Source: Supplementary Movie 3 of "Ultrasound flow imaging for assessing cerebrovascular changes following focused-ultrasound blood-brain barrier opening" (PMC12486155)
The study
The authors open the blood-brain barrier in living, isoflurane-anaesthetised wild-type mice with focused ultrasound (FUS) and intravenous microbubbles, and use ultrasound imaging of the same kind of microbubbles to examine the brain's blood vessels before and after.

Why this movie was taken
It follows individual microbubbles in a vessel of one mouse from the 350 kPa group, imaged through intact skin and skull with a 15.6 MHz array. FUS (1.5 MHz, 2 min) targeted the left hippocampus and thalamus. Left panel: pre-FUS; right panel: post-FUS, same field. The two are separate recordings, several minutes apart, shown on one common clock, so the bubbles are not the same ones. White: microbubbles; orange-red: vessel map. Horizontal grey dashed lines are guides for gauging distance travelled. Printed clock 0 to 119 ms, 120 frames, 1 ms apart. Scale bar 100 µm. The exact brain location of this crop is not stated.

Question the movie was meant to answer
How does microbubble movement through the same vessel compare before and after FUS?

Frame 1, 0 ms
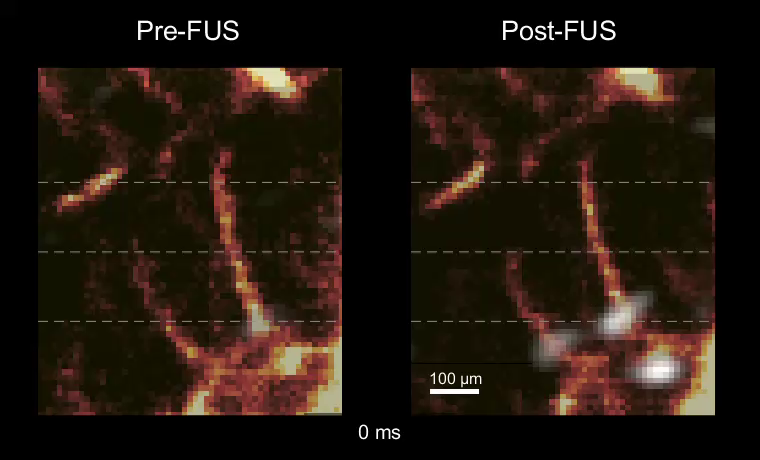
A small vessel in a living mouse brain carries blood between a larger vascular territory at its lower end and finer branches above, and intravenous microbubbles serve as its flow tracers. These gas-filled bubbles are only micrometres wide and stay in the bloodstream, so they travel roughly as red cells do. Each one appears as a blur tens of micrometres across because of the ultrasound's resolution, not its true size. The vessel map shows where blood is carried, but its apparent calibre depends on resolution and on how many bubbles were sampled.

Brain endothelial cells normally seal this lumen with tight junctions and limited transcytosis, while mural cells set vessel tone. In other work, bubbles oscillating under FUS loosen that barrier and can also provoke transient constriction and reduced flow. This movie probes only the flow; it cannot show leakage.

At the start, the central vessel is traceable in both recordings, so it still carried bubbles after FUS and was not occluded. A bubble sits near its lower end in each, faint before FUS and brighter after, giving comparable starting points. After FUS, two more bubbles lie in neighbouring vessels. Brightness and count at one instant say little about perfusion, and neither direction nor speed can be known yet.

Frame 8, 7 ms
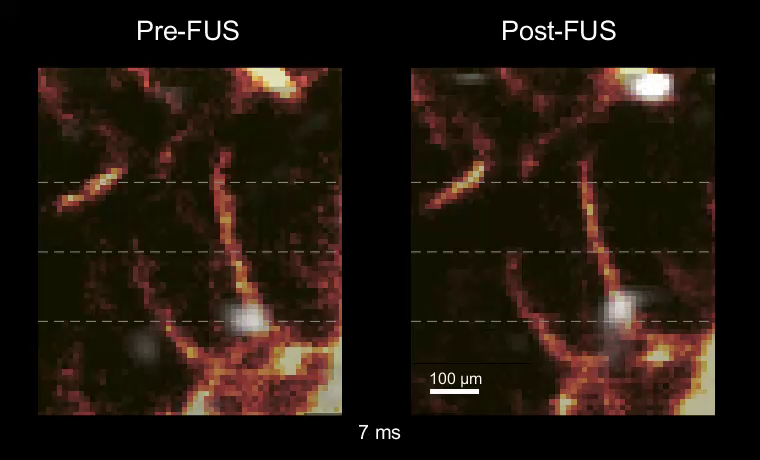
The bubbles at the lower end of the central vessel barely advance in either recording, so neither has yet shown sustained transport along it. Before FUS, the bubble brightens, but its centre slips about 20-30 µm to one side of the vessel's axis and rises only about 10 µm. After FUS, it ends perhaps 15 µm farther up the vessel, but its outline changes from frame to frame and that shift is smaller than its blur. A slow start would fit blood turning into the branch, or travel partly across the imaging plane. Upward flow is hinted at, but no speed difference can be claimed.

Elsewhere, blood is carrying other bubbles through view more briefly. After FUS, the two bubbles in neighbouring vessels fade within a few milliseconds, and another appears in the large upper vessel by 5 ms. They probably enter and leave the imaged slice, though changing echo strength or overlapping echoes could contribute. These disappearances therefore need not mean bubble destruction or blocked flow. The faint signal trailing below the central post-FUS bubble may be a second bubble, but it is too brief to follow.

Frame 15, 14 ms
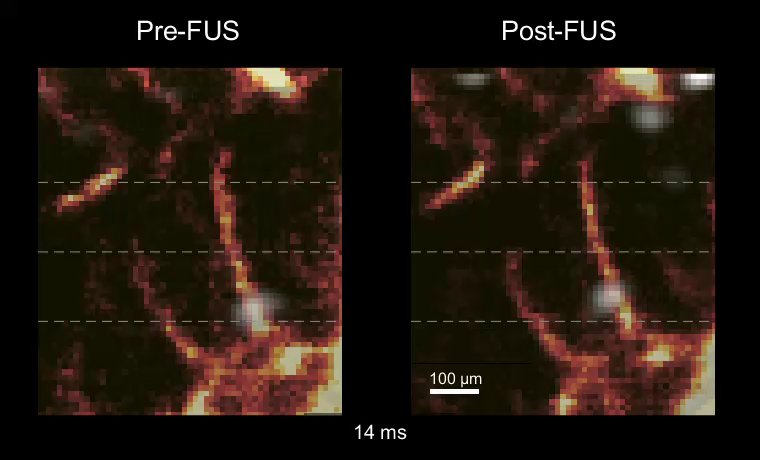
Blood in the central vessel now appears to run upward, away from the larger territory below, both before and after FUS. The pre-FUS bubble drifts about 10-20 µm in 7 ms and settles onto the vessel's axis. The post-FUS bubble advances about 25-30 µm and clears the lowest guide. That averages roughly 2 and 4 mm/s, but the steps are uneven and both shifts are smaller than the blur, so the post-FUS lead remains tentative. Still, this bubble gives no sign of stalled flow. Whether this is a feeding arteriole or a draining venule cannot be told, because the brain region is unknown.

Faint bubbles also flicker where the map shows little vessel, upper right before FUS and below the large upper vessel after it. They probably cross small or out-of-plane vessels that few bubbles sample. They need not mean leakage: micrometre-sized bubbles stay in the bloodstream, and similar signals occur before FUS.

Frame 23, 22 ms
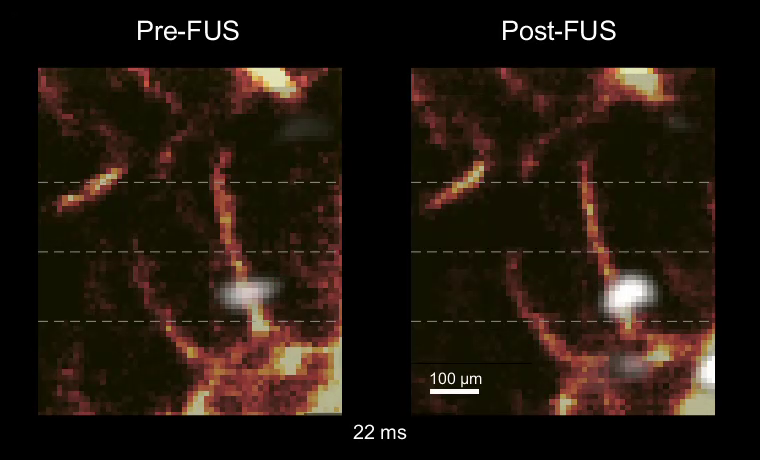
Blood in the central vessel still seems to flow upward before FUS, where the bubble dims, brightens again and ends about 30 µm farther along the vessel. More than half of that gain comes in the last 2 ms as the echo strengthens, so the roughly 3-4 mm/s average is provisional.

After FUS, net advance cannot be shown. The bubble almost vanishes by 17 ms, and the signal that returns and brightens strongly by 22 ms lies at nearly the same height but about 50 µm to the side. This may be the same bubble passing through the edge of the imaging slice, or a second one entering from behind, with interfering echoes also possible. Either way, the tentative post-FUS lead in the last note has gone: the two bubbles are now roughly level.

After FUS, other bubbles appear in the lower vascular territory, so it still carries blood, while the one beside the large upper vessel fades.

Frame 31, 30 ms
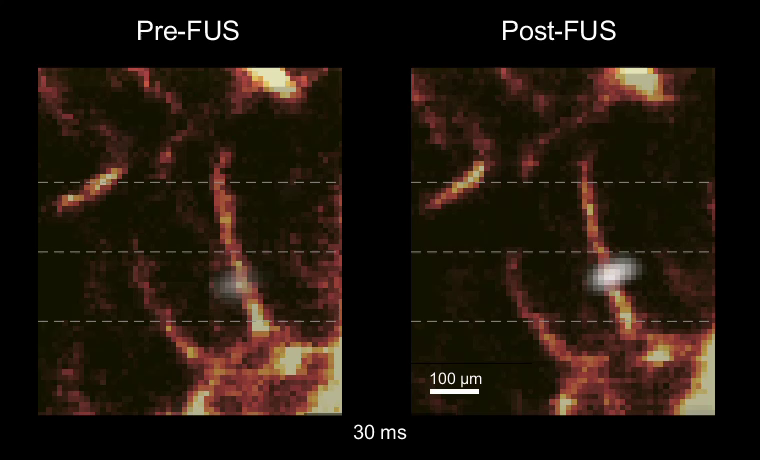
Blood in the central vessel is still moving upward after FUS, and this is now the clearest evidence for it. The bubble that had returned beside the vessel stays continuously visible, climbs about 40 µm towards the middle guide and ends closer to the vessel's axis. Nearly all of that climb comes in the first 5 ms, followed by a pause while the bubble brightens. This jerkiness may reflect out-of-plane travel or changing echo shape as much as real flow.

Before FUS, the bubble advances only about 15-25 µm and dims. It may be leaving the imaging slice or scattering less. The averages, about 2-3 mm/s before and 5 mm/s after, exceed typical capillary speeds in other work and suggest a small arteriole or venule. The post-FUS bubble again leads, by about 20 µm, but this lead has reversed before. One bubble per condition, in different streamlines or heartbeat phases, cannot establish faster flow. Whether it is the original post-FUS bubble remains unresolved.

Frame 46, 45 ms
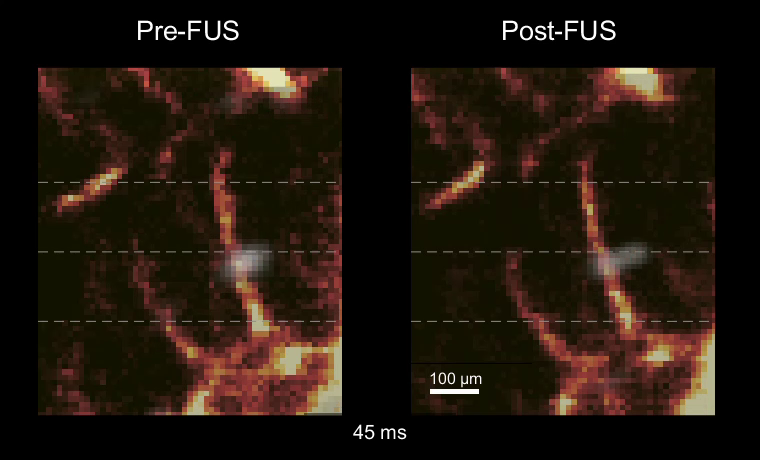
Blood in the central vessel keeps moving upward in both recordings, but this time the steadier advance is before FUS. The pre-FUS bubble climbs about 50 µm between 30 and 40 ms, roughly 5 mm/s, and its blur brightens just below the middle guide. It dims as it reaches the guide at 41-42 ms, and the signal at 45 ms sits about 25 µm lower and to the side. That is more likely a changing echo or another bubble than blood reversing.

After FUS, the bubble settles onto the vessel's axis but hardly rises until about 40 ms, then gains perhaps 15-20 µm as it fades and its signal stretches sideways. The two are again nearly level, so the post-FUS lead has not lasted.

These runs and halts last about 10 ms or less, whereas a heartbeat takes roughly 150 ms in isoflurane-anaesthetised mice (rates near 400 per minute are implied in PMC4760442). The pulse alone could hardly produce them; travel through the slice or changing echo shape fits better.

From 34 to 41 ms, further post-FUS signals come and go between the central vessel's mouth and the foot of the curved left vessel, brightest at 39 ms. They are probably other bubbles crossing the junction, since none climbs behind the leader. Before FUS, a bubble shows briefly in the curved left vessel at 43-44 ms, so that branch carries blood too.

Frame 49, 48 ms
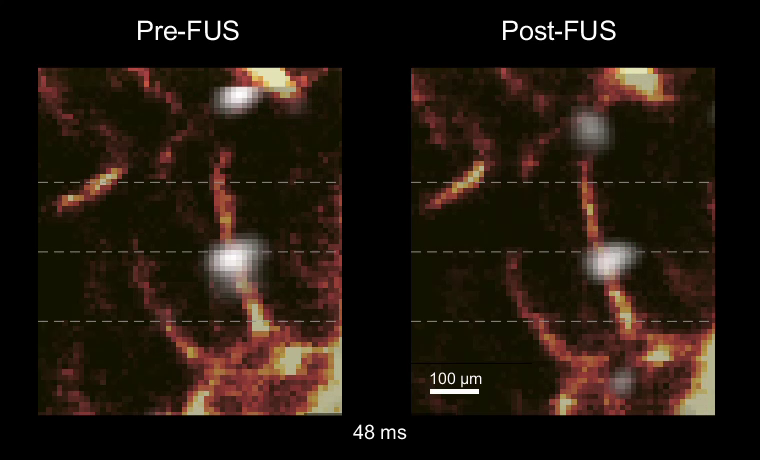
Blood flow along the central vessel makes no measurable headway over these 3 ms, and the pre- and post-FUS bubbles stay level, both just below the middle guide. Before FUS, the echo strengthens and its centre shifts about 30 µm sideways onto the vessel's axis. That suggests the offset signal at 45 ms was a distorted or overlapping echo, not reversed flow. After FUS, the bubble nearly fades at 46 ms, then returns brightly at almost the same height. It was probably not destroyed, although a second bubble could have replaced it.

Elsewhere, bubbles emerge beside the large upper vessel before FUS, and between that vessel and the central vessel's upper end after it. The latter hints at a poorly sampled connection, but it hardly moves and no bubble is seen travelling there. After FUS, another flares and dims in the lower territory.

Several separate bubbles brighten together within each recording, so a shared imaging effect may contribute; brightness should not be read as flow.

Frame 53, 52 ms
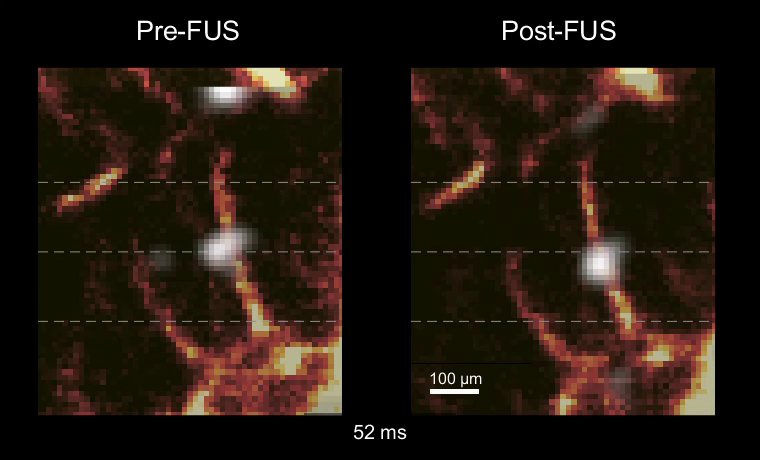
Blood in the central vessel edges upward again before FUS but shows no net advance after it. The pre-FUS bubble rises about 20 µm and reaches the middle guide, mostly between 49 and 51 ms, while the post-FUS bubble stays just below and shifts perhaps 20 µm sideways onto the vessel's axis. The roughly 30 µm pre-FUS lead is still within the blur, and pulsatile flow or out-of-plane travel could account for it, so it is no evidence that FUS slowed flow.

Before FUS, the curved vessel to the left also carries a bubble. A fainter signal higher up overlaps it in time at 51 ms, so this is probably a second bubble rather than one leaping about 100 µm in a millisecond.

After FUS, the fading upper bubble drifts about 20 µm towards the large vessel and now lies along the faint side branch, which weakens my suggestion of a connection to the central vessel.

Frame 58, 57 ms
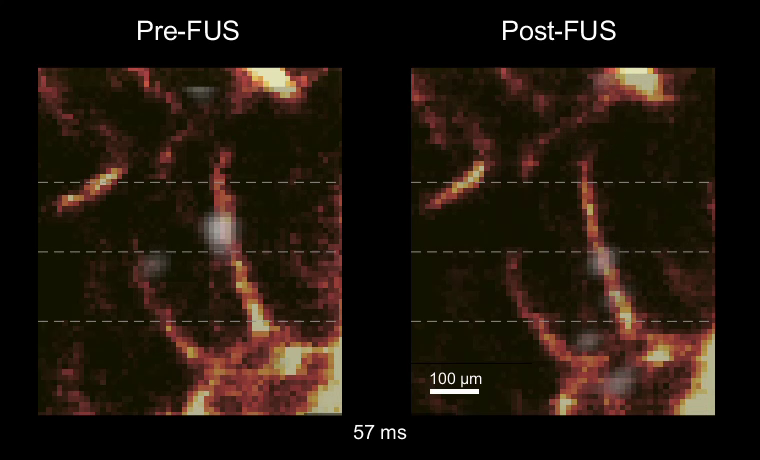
Blood in the central vessel is now carrying its pre-FUS bubble upward in the most even run so far. The bubble rises at every millisecond, about 30-40 µm in all, passes the middle guide and stays near the axis before dimming. That is roughly 6-8 mm/s, faster than its earlier averages. A more central streamline or faster flow would fit, but its 30-41 ms run ended in a step back, so changing echo shape may exaggerate these runs.

After FUS, the leading bubble shows little net rise and fades just below the guide. From 54 ms its signal stretches down along the vessel, briefly with two lobes, so a second bubble probably follows in the same lumen, though a distorted echo is possible. If so, blood is still entering from below rather than being blocked.

The pre-FUS lead is now about 60 µm, roughly one blur width and the widest yet, but heartbeat phase is unmatched between recordings, so it cannot be attributed to FUS. Fresh bubbles also appear in the lower territory after FUS. Before FUS, the bubble beside the large upper vessel drifts steadily away from it, about 40 µm between 52 and 57 ms, as flow in a small side vessel would carry it. The bubble beside the curved left vessel makes no clear headway.

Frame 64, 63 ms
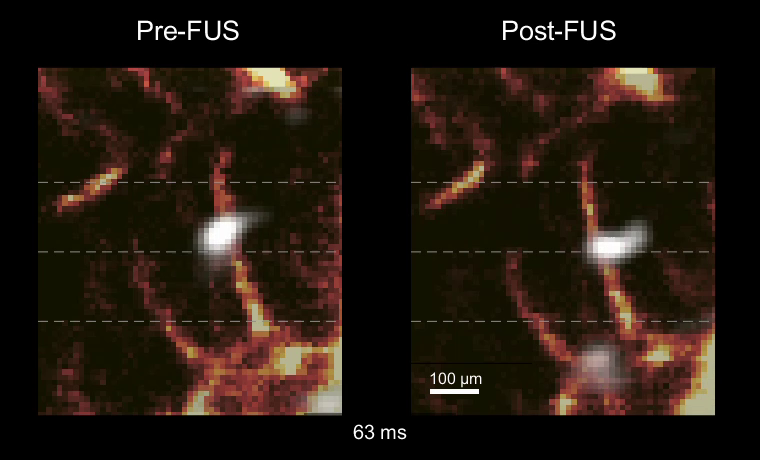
Blood in the central vessel now seems to be carrying more than one bubble before FUS, so no single bubble can be followed through this interval. The leader almost fades by 59 ms as a second signal strengthens about 110 µm behind it, below the middle guide. Two lobes persist until 62 ms, then one bright signal dominates near the leader's 57 ms position. The follower may be catching up or the leader returning; overlapping echoes could do either, so this is not evidence of stalled flow.

After FUS, the leading bubble rises about 30 µm and just clears the middle guide, averaging roughly 5 mm/s. The trailing signal fades by 61 ms without visibly catching up. The apparent pre-FUS lead shrinks to about 25 µm, within the blur and perhaps between non-equivalent bubbles.

The post-FUS signal stretches sideways beyond the vessel, but a similar tail before FUS favours overlapping echoes or a crossing vessel over leakage. Bubbles keep flickering through the lower territory after FUS, confirming only that it still carries blood.

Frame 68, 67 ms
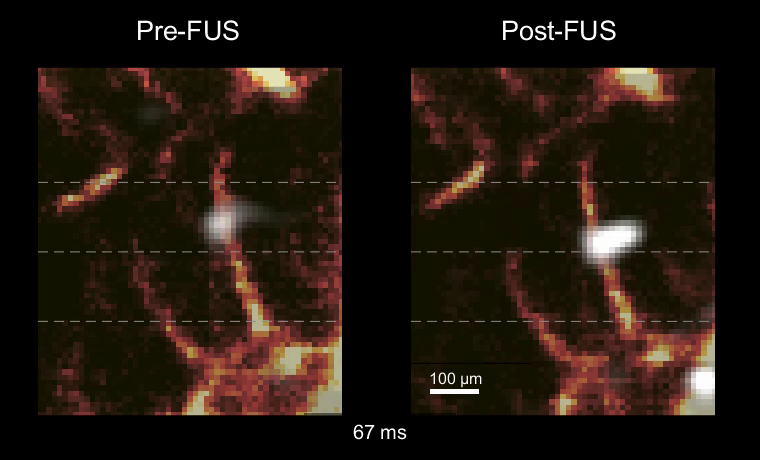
Blood in the central vessel shows little clear transport over these 4 ms. Before FUS, one compact bubble remains and the faint trailing lobe disappears, so the possible follower has merged with it, faded or left the slice. The signal rises only about 20 µm, mostly in the final millisecond as it dims; because fading can shift its apparent centre, I would not read a speed from that step.

After FUS, the bubble brightens strongly but stays just above the middle guide without net advance. Its sideways extension persists, suggesting a second bubble in a poorly sampled branch or an overlapping echo. A similar pre-FUS tail on the same side means FUS need not have caused it, and leakage remains unlikely. The roughly 35 µm pre-FUS lead is still within the blur.

Lower down after FUS, one bubble fades while another comes into view at the edge of the large vessel, showing that this vessel still carries blood.

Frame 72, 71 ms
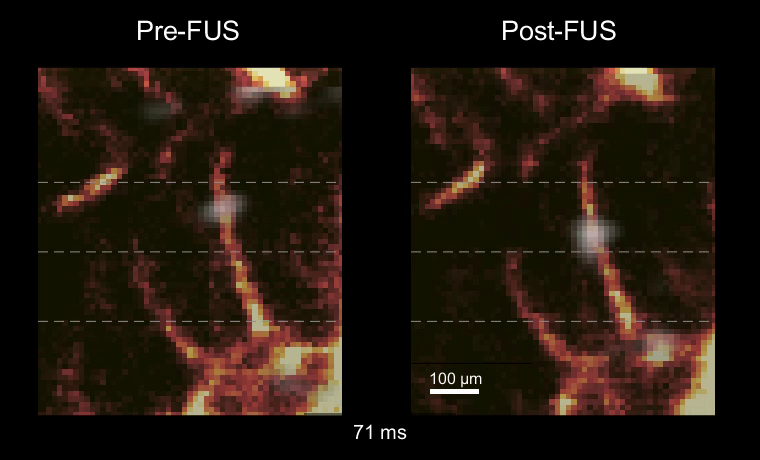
Blood in the central vessel carries its pre-FUS bubble a further 30 µm or so, while the post-FUS bubble advances less. The pre-FUS rise falls mostly in the first 1-2 ms; the bubble then hovers about 50 µm short of the upper guide. It keeps that height as its echo recovers at 69 ms, so fading alone is unlikely to explain the step. Still, one brief spurt gives no reliable speed.

After FUS, the signal dims and shrinks to a single blur on the vessel's axis, with a net rise of only about 10-20 µm, exaggerated if the lost extension had been pulling its centre. That extension fades roughly in place, as the pre-FUS tail did by 69 ms, which favours a passing second bubble or overlapping echoes over a stationary leak. The pre-FUS lead widens to about 55 µm, but unmatched streamlines and heartbeat phases still prevent attributing it to FUS.

Lower down after FUS, the bubble in the large vessel fades, and by 70 ms another appears beside the central vessel's base, some 60-70 µm from its mouth. It might enter that vessel, but has not yet done so.

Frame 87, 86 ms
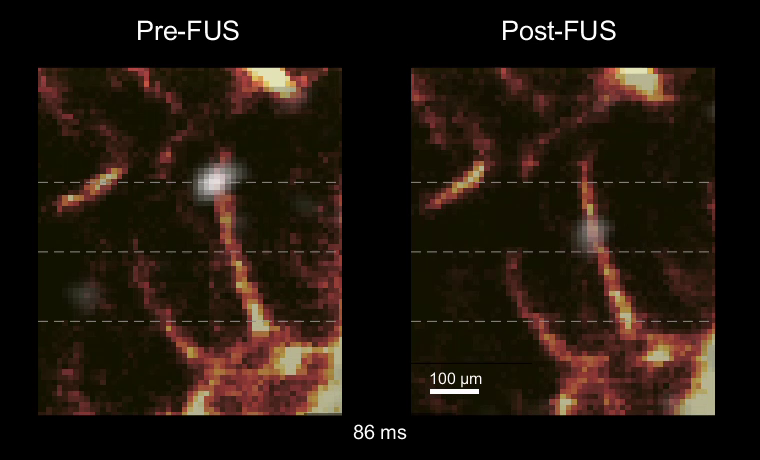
Before FUS, blood in the central vessel resumes carrying its bubble upward, while the post-FUS bubble makes no net headway. The pre-FUS signal first slips down about 20 µm, then gains about 40 µm between 76 and 78 ms, and rises more gradually to the upper guide: roughly 55 µm net, or nearly 4 mm/s. Slips of 20-35 µm also followed 41 and 57 ms, so runs and halts before FUS recur about every 15 ms. That is some ten times faster than a heartbeat, so the pulse does not cause them. They recur about every 50 µm of travel, close to half the 15.6 MHz wavelength, so they are probably largely echo interference superimposed on a steadier advance.

After FUS, the signal nearly fades by 78 ms and returns at almost the same height: a near-stall since about 70 ms, too long for that 15 ms pattern. The pre-FUS lead is now about 105 µm and, for the first time, clearly exceeds both the blur and the wobble of the tracks. Slower local flow, a near-wall path, a slow cardiac phase or a replacement bubble could each explain this, so constriction after FUS remains only a possibility.

The post-FUS bubble near the vessel's base disappears by 74 ms without visibly entering it.

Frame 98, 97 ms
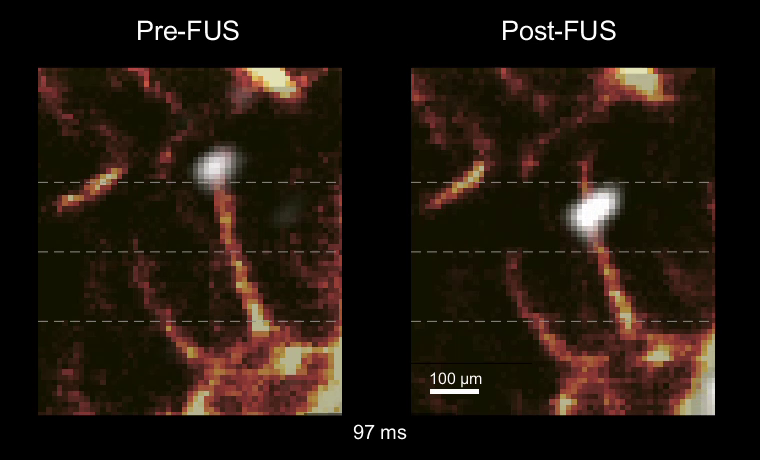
Blood in the central vessel is carrying its post-FUS bubble upward again, so the near-stall since about 70 ms was not lasting arrest at a blocked site. The signal rises about 40 µm, nearly all by 95 ms, then brightens strongly. That is roughly 4 mm/s, still provisional because the sideways extension returns from 92 ms, and a second bubble or overlapping echoes may pull the apparent centre upward.

Before FUS, the bubble hovers at the upper guide until 93 ms, then gains about 25 µm towards the vessel's mapped upper end. Its lead shrinks slightly, to about 90 µm. Runs and halts therefore occur in both recordings, and travel through the slice, changing streamlines or echo interference could produce them without a change in tone. That weakens constriction as an explanation for the post-FUS pause itself.

After FUS, bubbles flare in the large lower vessel at 90 ms, and a signal reaches the central vessel's base at 91-93 ms. It fades without visibly climbing, so entry remains unproven.

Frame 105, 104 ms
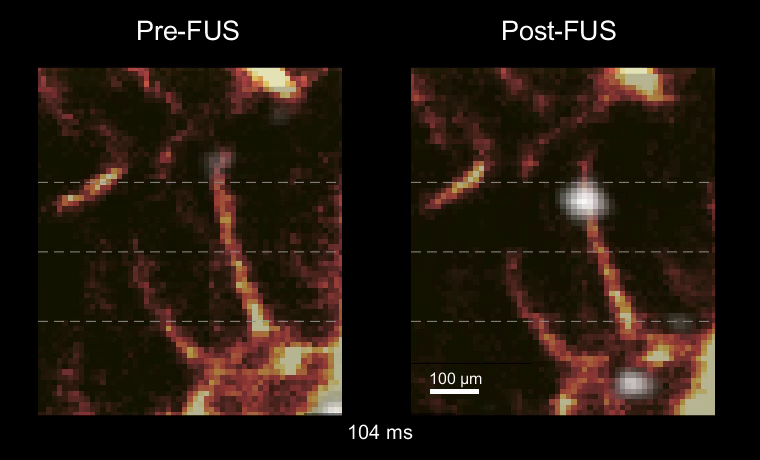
Blood in the central vessel is still carrying its post-FUS bubble upward, while the pre-FUS bubble is probably leaving the imaged slice. Before FUS, the echo fades steadily from 98 ms, rising at most 15 µm, and is almost gone where the mapped vessel also ends. The vessel probably turns out of plane there or divides into poorly sampled branches. A weaker echo is possible too, so neither destruction nor stalling need be involved.

After FUS, the sideways extension briefly becomes a separate lobe at 98 ms, then fades, leaving one compact bubble on the axis. That bubble keeps its height and gains roughly 25 µm, mostly by 100-102 ms, before hovering below the upper guide. The climb in the last note was therefore mostly not created by the extension, though its speed remains rough. The pre-FUS lead, about 80 µm, is now measured against a fading echo.

After FUS, a bubble flickers and then brightens in the lower territory without visibly entering the central vessel.

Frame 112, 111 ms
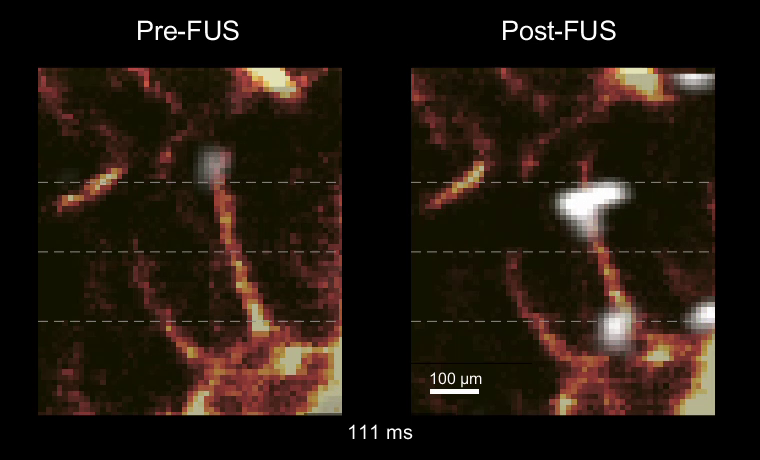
Blood in the central vessel makes no clear headway over these 7 ms in either recording, but after FUS a second bubble has appeared beside the vessel's mouth. It shows there by 108 ms, alongside a separate signal lower down, then brightens strongly. It rises 10 µm at most, within the scatter of its position, and stays about 30 µm off the axis. It persists longer than earlier candidates, but blood has not carried it past the lowest guide, so it may be crossing the junction rather than entering the vessel.

The leading post-FUS bubble hovers below the upper guide. Its sideways extension returns and flares at 111 ms. Having recurred with the bubble at different heights, it fits overlapping echoes or a companion bubble better than one fixed branch or leak.

Before FUS, the echo recovers at the vessel's mapped upper end, so my suggestion that the bubble was leaving the slice was premature, unless another has replaced it. The roughly 80 µm lead is unchanged and still cannot be attributed to FUS.

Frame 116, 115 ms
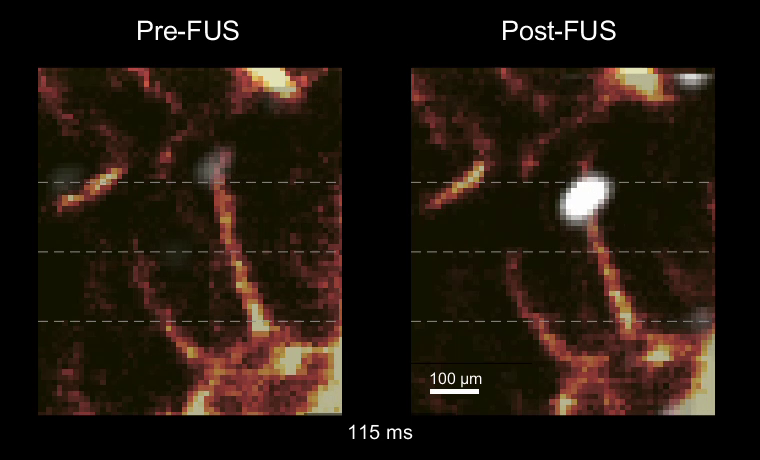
Blood in the central vessel shows no clear upward transport in either recording, and the second post-FUS bubble has not gone on to climb it. That signal stretches obliquely across the vessel's mouth at 112 ms, fades at 113 ms and is gone by 114 ms, having stayed near the lowest guide. It probably left the imaged slice through the junction, or its echo weakened, so it is not evidence of blood entering from below.

The leading post-FUS bubble stays bright below the upper guide as its sideways extension and a fainter tail along the vessel both disappear, leaving one compact blur by 115 ms. Its apparent rise, about 15 µm at most, could come from that change of outline. This loss without a separating bubble favours overlapping echoes, and argues against leaked bubbles lodged in tissue.

Before FUS, the bubble dims and sits a few micrometres lower at the vessel's upper end, too little to mean reversal. The lead narrows to about 60 µm. That is still more than the wobble seen along either track, but the pre-FUS bubble is no longer advancing, so the gap no longer compares two moving bubbles.

